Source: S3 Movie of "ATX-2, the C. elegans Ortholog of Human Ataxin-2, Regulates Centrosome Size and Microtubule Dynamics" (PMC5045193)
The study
The authors deplete ATX-2, the worm ortholog of human Ataxin-2, by feeding RNAi or with a temperature-sensitive mutant, and examine cell division, centrosomes and microtubules in early C. elegans embryos by live and fixed confocal microscopy.

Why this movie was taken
It follows meiosis II and the minutes after it in newly fertilised one-cell embryos. Left panel: control. Right panel: atx-2(RNAi). Both express GFP-α-tubulin (microtubules, green), mCherry-γ-tubulin (centrosomes) and mCherry-H2B (histone, DNA); the two mCherry markers share one colour, which appears magenta. Time zero is metaphase of meiosis II, so the spindle at the start is the meiotic spindle. There are 18 frames, one per minute, with a printed clock from 00:00 to +17:00. Any arrow is the authors' annotation. Scale bar 5 µm.

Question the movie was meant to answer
Does depleting ATX-2 change how the meiotic spindle and the DNA behave, or their timing, from metaphase of meiosis II onward?

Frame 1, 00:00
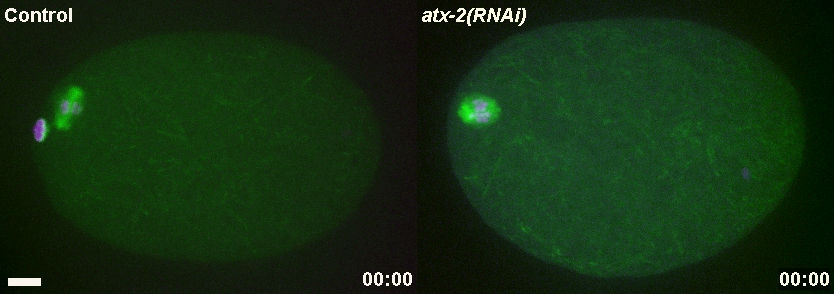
Each panel is a newly fertilised one-cell embryo in which the oocyte chromosomes are still completing meiosis while the sperm DNA waits, usually at the opposite, future posterior end. The female meiotic spindle has no centrosomes. Motors and microtubule-severing katanin shape it, and it sits at the cortex so that anaphase II can discard one set of sister chromatids into a second polar body. In wild-type worms the spindle then disassembles, the retained chromatids form the oocyte pronucleus, and the sperm's centrioles recruit γ-tubulin and build asters. The experiment asks whether these steps, or their timing, need ATX-2, a protein that binds RNA and so might act through translation.

Both embryos are now at metaphase II, with histone-labelled chromosomes inside a compact, tubulin-rich spindle at the anterior cortex. The control spindle lies oblique to the cortex, beside a histone-bright body that is probably the first polar body; none is visible in the depleted embryo, perhaps because it is out of focus. The depleted spindle points roughly at the cortex, its chromosomes resolved as parallel bars, so it may be further through its normal rotation. A faint histone spot near its posterior end is probably sperm DNA. Fine microtubules cross both cytoplasms and look more prominent after depletion, though expression could differ.

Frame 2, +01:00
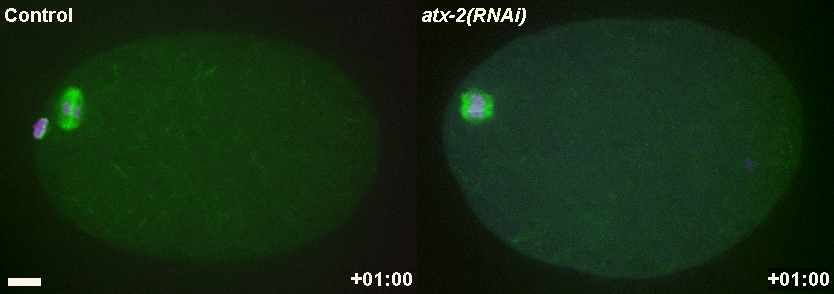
Neither embryo shows clear anaphase separation yet, but the depleted spindle is remodelling. It has shortened along its pole-to-pole axis and become almost square, while its chromosomes remain in parallel bars along that axis. In wild-type worms, meiotic spindles shorten and turn end-on to the cortex as the anaphase-promoting complex becomes active, so this is probably preparation for anaphase II. Some bars look two-lobed, perhaps paired sister chromatids starting to resolve.

The control spindle keeps most of its length and has swung only slightly, still lying roughly along the cortex with its chromosomes at the middle, so it has yet to complete that rotation. The lead in the depleted embryo may simply reflect how time zero was assigned.

Fine cytoplasmic microtubules are now sparser in the depleted embryo than in the control, so their earlier prominence there was not a stable difference; focus or ordinary turnover could explain it. The probable sperm DNA remains near the posterior end, with no visible aster.

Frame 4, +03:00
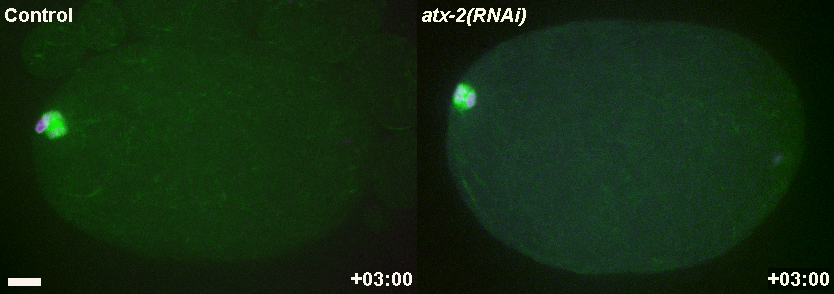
Both embryos shorten their spindles and enter anaphase II within about a minute of each other, so ATX-2 depletion has not visibly blocked the start of chromatid separation. They differ in the order of rotation and separation. The control spindle rounds up by +02:00 with its chromosomes still central. By +03:00 it abuts the cortex beside the first polar body, and two paler histone sets sit at opposite ends of dense tubulin, about 2.3 µm apart along a line that still runs roughly parallel to the cortex, so its chromatids appear to part before the spindle has turned end-on. The polar body hides part of the cortical set, which makes this angle approximate. The depleted spindle is already end-on when it reaches the cortex, and its histone splits into two masses about 1.7 µm apart, one toward the cortex and one inward.

In other work, separase cuts the remaining cohesin at this step, and microtubules between the chromatids push them apart (PMC5684144, shown for worm oocytes); that probably happens here. The control's catching up supports the earlier idea that the depleted embryo's lead partly reflected time-zero alignment.

The probable sperm DNA in the depleted embryo drifts toward the posterior cortex, still without a visible aster. A small, steady histone spot near the control's posterior end is its counterpart.

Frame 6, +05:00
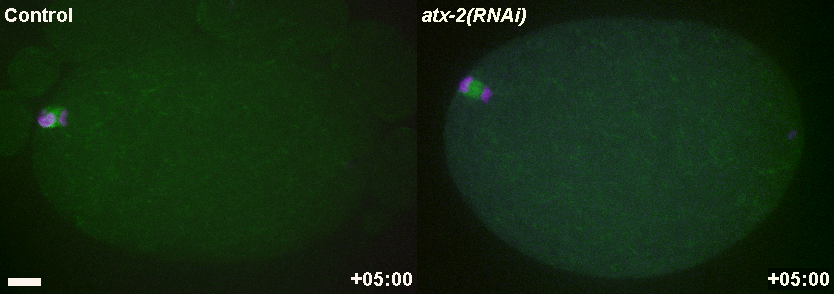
Both embryos carry anaphase II forward at a similar pace, so the machinery that separates sister chromatids still works after ATX-2 depletion. In the depleted embryo, the chromatid sets move from about 1.7 to 3.4 µm apart in two minutes. The outer set stays at the cortex while the inner set moves into the cytoplasm. Tubulin is lost around and outside the chromatids but persists between them, as in wild-type worm meiosis, where the poles disassemble and microtubules between the chromatids push them apart (PMC5684144). The midzone also dims by +05:00 in both embryos, probably as its microtubules thin out or depolymerise.

The control spindle completes its turn between +03:00 and +04:00, so its chromatid axis now points at the cortex, with an inner set, midzone tubulin and a cortical set. The first polar body covers most of the cortical set, but its visible edge lies about 3.4 µm from the inner set by +05:00, much the same as after depletion. Neither embryo visibly pinches off a second polar body yet.

The depleted embryo's probable sperm DNA settles beside the posterior cortex, still without an aster.

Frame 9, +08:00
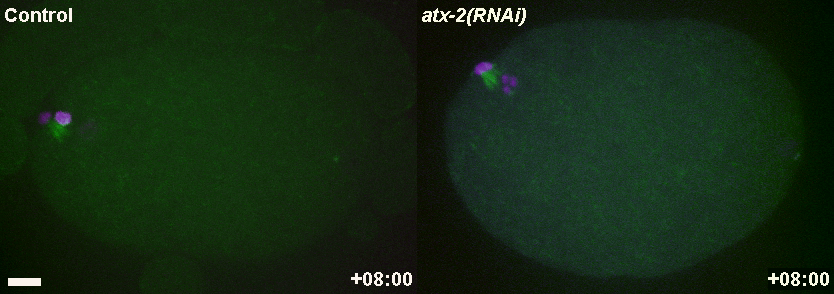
Both embryos leave anaphase II and begin rebuilding nuclei, but the oocyte chromatin now behaves differently. In the control, the first polar body shifts aside by +06:00 and uncovers the cortical chromatid set, about as bright as the inner set and 4.7 µm from it. This outer set, bound for the second polar body, stays compact at the cortex, while the inner set keeps moving inward, to roughly 6 µm away by +08:00. The inner set fades to a broad, faint patch by +07:00, as expected when chromatids decondense into a pronucleus, so in the normal embryo too the outer chromatin decondenses later than the inner.

In the depleted embryo, the sets are about 4.3 µm apart at +06:00 and then plateau near 4.5 µm. Its inner chromatin stays condensed and resolves into several lumps by +08:00, so decondensation may be delayed or nuclear assembly fragmented; a single focal plane cannot settle this.

Midzone tubulin persists in both embryos, so its earlier dimming was not steady disassembly. In the depleted embryo it narrows and loses contact with the inner set, consistent with microtubule bundling.

Sperm DNA becomes diffuse in the control at about +06:00 and in the depleted embryo at about +07:00, so any delay in paternal decondensation is small. A small tubulin focus lies near the sperm DNA in both by +08:00, probably sperm centrosomes starting microtubule nucleation without obvious delay.

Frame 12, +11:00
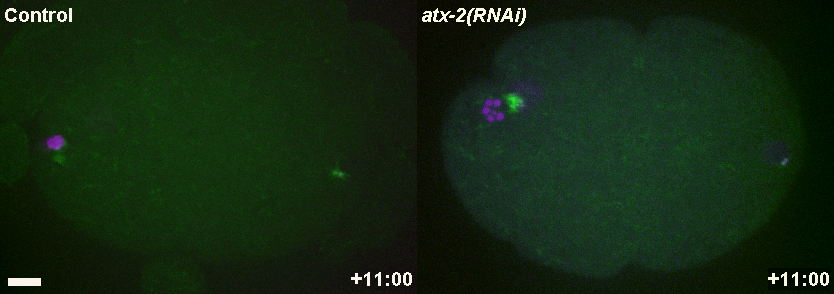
The depleted embryo takes its outer chromatids back into the cytoplasm instead of discarding them. That set lies within about 1.5 µm of the cortex until +08:00, then moves inward to 2.7 µm at +10:00 and 4.6 µm at +11:00. As it moves, it opens into about six condensed bodies, matching the worm's haploid number and probably seen end-on. A furrow indents the cortex beside it, so polar body extrusion is probably failing; a polar body sliding over the embryo could look similar. The midzone follows the set inward and its tubulin roughly doubles from +08:00 to +10:00, while the control's midzone shrinks to a remnant. The control's outer set remains at the cortex and dims and blurs, through decondensation or loss of focus.

Oocyte chromatin in the depleted embryo now decondenses: the inner lumps soften by +09:00 and become a faint, broad pronucleus-like patch by +10:00, two to three minutes after the control.

The depleted cortex also furrows at mid-embryo, perhaps as early ruffling or pseudocleavage, actomyosin contractions normal near this stage; the control shows no clear furrow.

Beside the depleted sperm pronucleus, paired centrosomes carry bright γ-tubulin by +10:00, when the control's is barely detectable. The difference exceeds the brightness difference in histone between panels, so recruitment may be early or excessive. Yet the control's centrosome forms a short-rayed aster and the depleted pair shows no clear rays.

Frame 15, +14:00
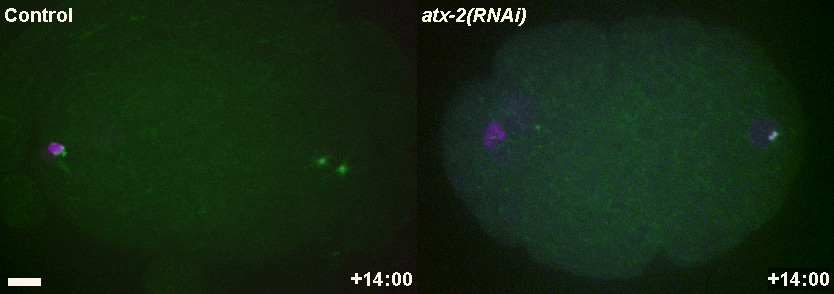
The depleted embryo probably retains the chromatids meant for the second polar body. The arrowed set (+12:00) keeps moving inward, from about 4.6 to 7.5 µm inside the embryo's outline, and its six bodies lose their ring, blur and partly merge by +14:00. This may be a response to zygotic cytoplasm, with the retained set beginning to decondense into an extra nucleus. The depth and the change of form make an overlying polar body less likely but do not exclude it. A second, very faint histone patch appears on its far side at +13:00. In the control, the compact body still at the anterior end is the first polar body; the outer chromatid set beside it is now only a dim haze, so its condensation cannot be compared directly with the retained set.

The dense midzone tubulin vanishes within a minute. A small tailed remnant appears deeper in the cytoplasm at +13:00 and shrinks, so the midzone may be dismantled without having guided ring closure, though part of it could be out of focus.

At the posterior, the control's sperm centrosomes separate from less than 1 µm to about 3.3 µm, probably pulled by dynein and cortical flow. The depleted pair gains tubulin and γ-tubulin but stays 0.6 to 0.8 µm apart, without clear rays, on the posterior side of its enlarging pronucleus, which moves away from the cortex. Separation is probably delayed, unless the pair lies along the viewing axis.

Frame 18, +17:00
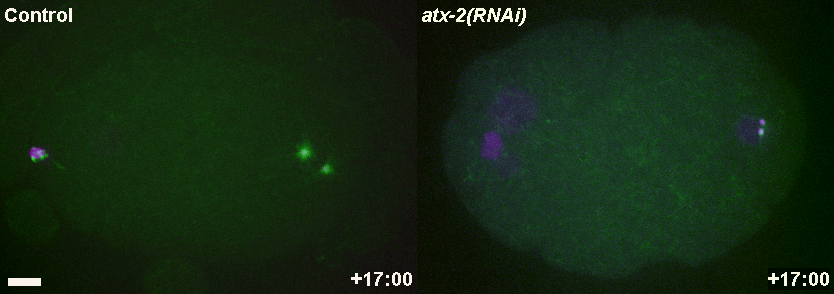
The depleted embryo now packages maternal DNA it should have discarded. Its retained chromatids lose their lumps and become a smooth, rounded, nucleus-like body that is still denser than its neighbour, consistent with late decondensation. This strengthens the case for failed second polar body extrusion. Beside it the main oocyte pronucleus enlarges. The faint patch on the other side of the retained body becomes clearer, suggesting a third nucleus. Its origin is not visible: it could be inner chromatids that separated from the rest, or chromatin left from the first meiotic division, since no first polar body is seen in this embryo. The control's first polar body stays compact, with a tubulin remnant beside it.

The control's centrosomes mature into brighter asters, reach about 4 µm apart by +15:00, hold that spacing and move anteriorly together. The depleted pair separates only at +17:00, to about 1.7 µm, while its sperm pronucleus moves slightly inward. Those centrosomes carry at least as much γ-tubulin signal as the control's but roughly half the tubulin and no clear rays. Microtubule growth or stability may therefore be limiting, not γ-tubulin recruitment.

The furrow beside the retained chromatids relaxes by +16:00, but a mid-embryo furrow about 2 µm deep persists at +17:00, so cortical contractility is not simply absent.

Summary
The acentrosomal meiotic spindle separates sister chromatids at the anterior cortex, while sperm centrioles supply the zygote's centrosomes at the posterior. Both embryos begin at metaphase II (00:00), compact their spindles and enter anaphase II by about +03:00, with tubulin persisting between the separating chromatids. In the control, the sets are about 4.7 µm apart at +06:00; the inner set then decondenses by +07:00, while the outer set stays at the cortex beside the compact first polar body and dims from about +10:00.

In the atx-2(RNAi) embryo, the sets plateau near 4.5 µm, and the inner set decondenses only around +09:00 to +10:00. The outer set leaves the cortex after +08:00, opens into about six bodies and lies about 7 µm inside the outline by +13:00. Its midzone tubulin roughly doubles by +10:00, then disappears by +12:00. By +17:00 the retained set is a rounded, nucleus-like body beside the oocyte pronucleus and a probable third nucleus. Sperm centrosomes appear in both embryos near +08:00. The control's become asters about 4 µm apart, while the depleted pair, bright in γ-tubulin from +10:00, reaches only about 1.7 µm without clear rays.

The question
Partly. The depleted spindle shortens, and its chromatids separate at nearly the control's time and pace (00:00 to +06:00), so no major defect in chromatid separation is evident. DNA behaviour changes afterwards. Inner-set decondensation is probably two to three minutes late, although sperm DNA becomes diffuse at most about a minute late (+06:00 against +07:00). The outer set moves back inward and decondenses within the embryo (+09:00 to +17:00), suggesting failed second polar body extrusion, a defect also reported in other atx-2 mutants (PMC12426773). With one embryo per condition, uncertain time-zero alignment, limited focal depth and fainter control histone, the movie cannot establish how often this occurs, exact timing or whether ATX-2 acts directly.

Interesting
1. Outer chromatids stay condensed longer than inner ones in both embryos, so that lag is not itself the defect. In the depleted embryo they lose their condensed form only after moving away from the cortex, so the cortex or midzone may locally delay nuclear assembly. Confidence is moderate. Membrane and nuclear-envelope markers with z-stacks could test this.

2. The depleted centrosomes carry γ-tubulin earlier and more strongly than the control's, yet have roughly half the tubulin at +17:00, no clear rays and a narrow spacing. Microtubule growth or stability may be limiting, with weak asters slowing separation; another depleted embryo from this study has long rays at a later stage, so the weakness may be temporary. Confidence is moderate for the difference and low for the cause, because marker levels may differ. EBP-2 comet tracking and quantified γ-tubulin would test it.

3. Failed extrusion and slow centrosome separation could share a cause. Separase is needed for sperm centrioles to separate after meiosis II (PMC3722485), and atx-2 mutants have less of it on chromatin (PMC12426773). But the depleted chromatids part on time and the centrosomes are already two spots by +10:00, so a complete separase failure is unlikely. The cortex also furrows from +09:00, with a mid-embryo furrow still present at +17:00, so contractility persists and ring placement or midzone coupling may fail instead. Confidence is low. Imaging separase and myosin (NMY-2) together would test it.

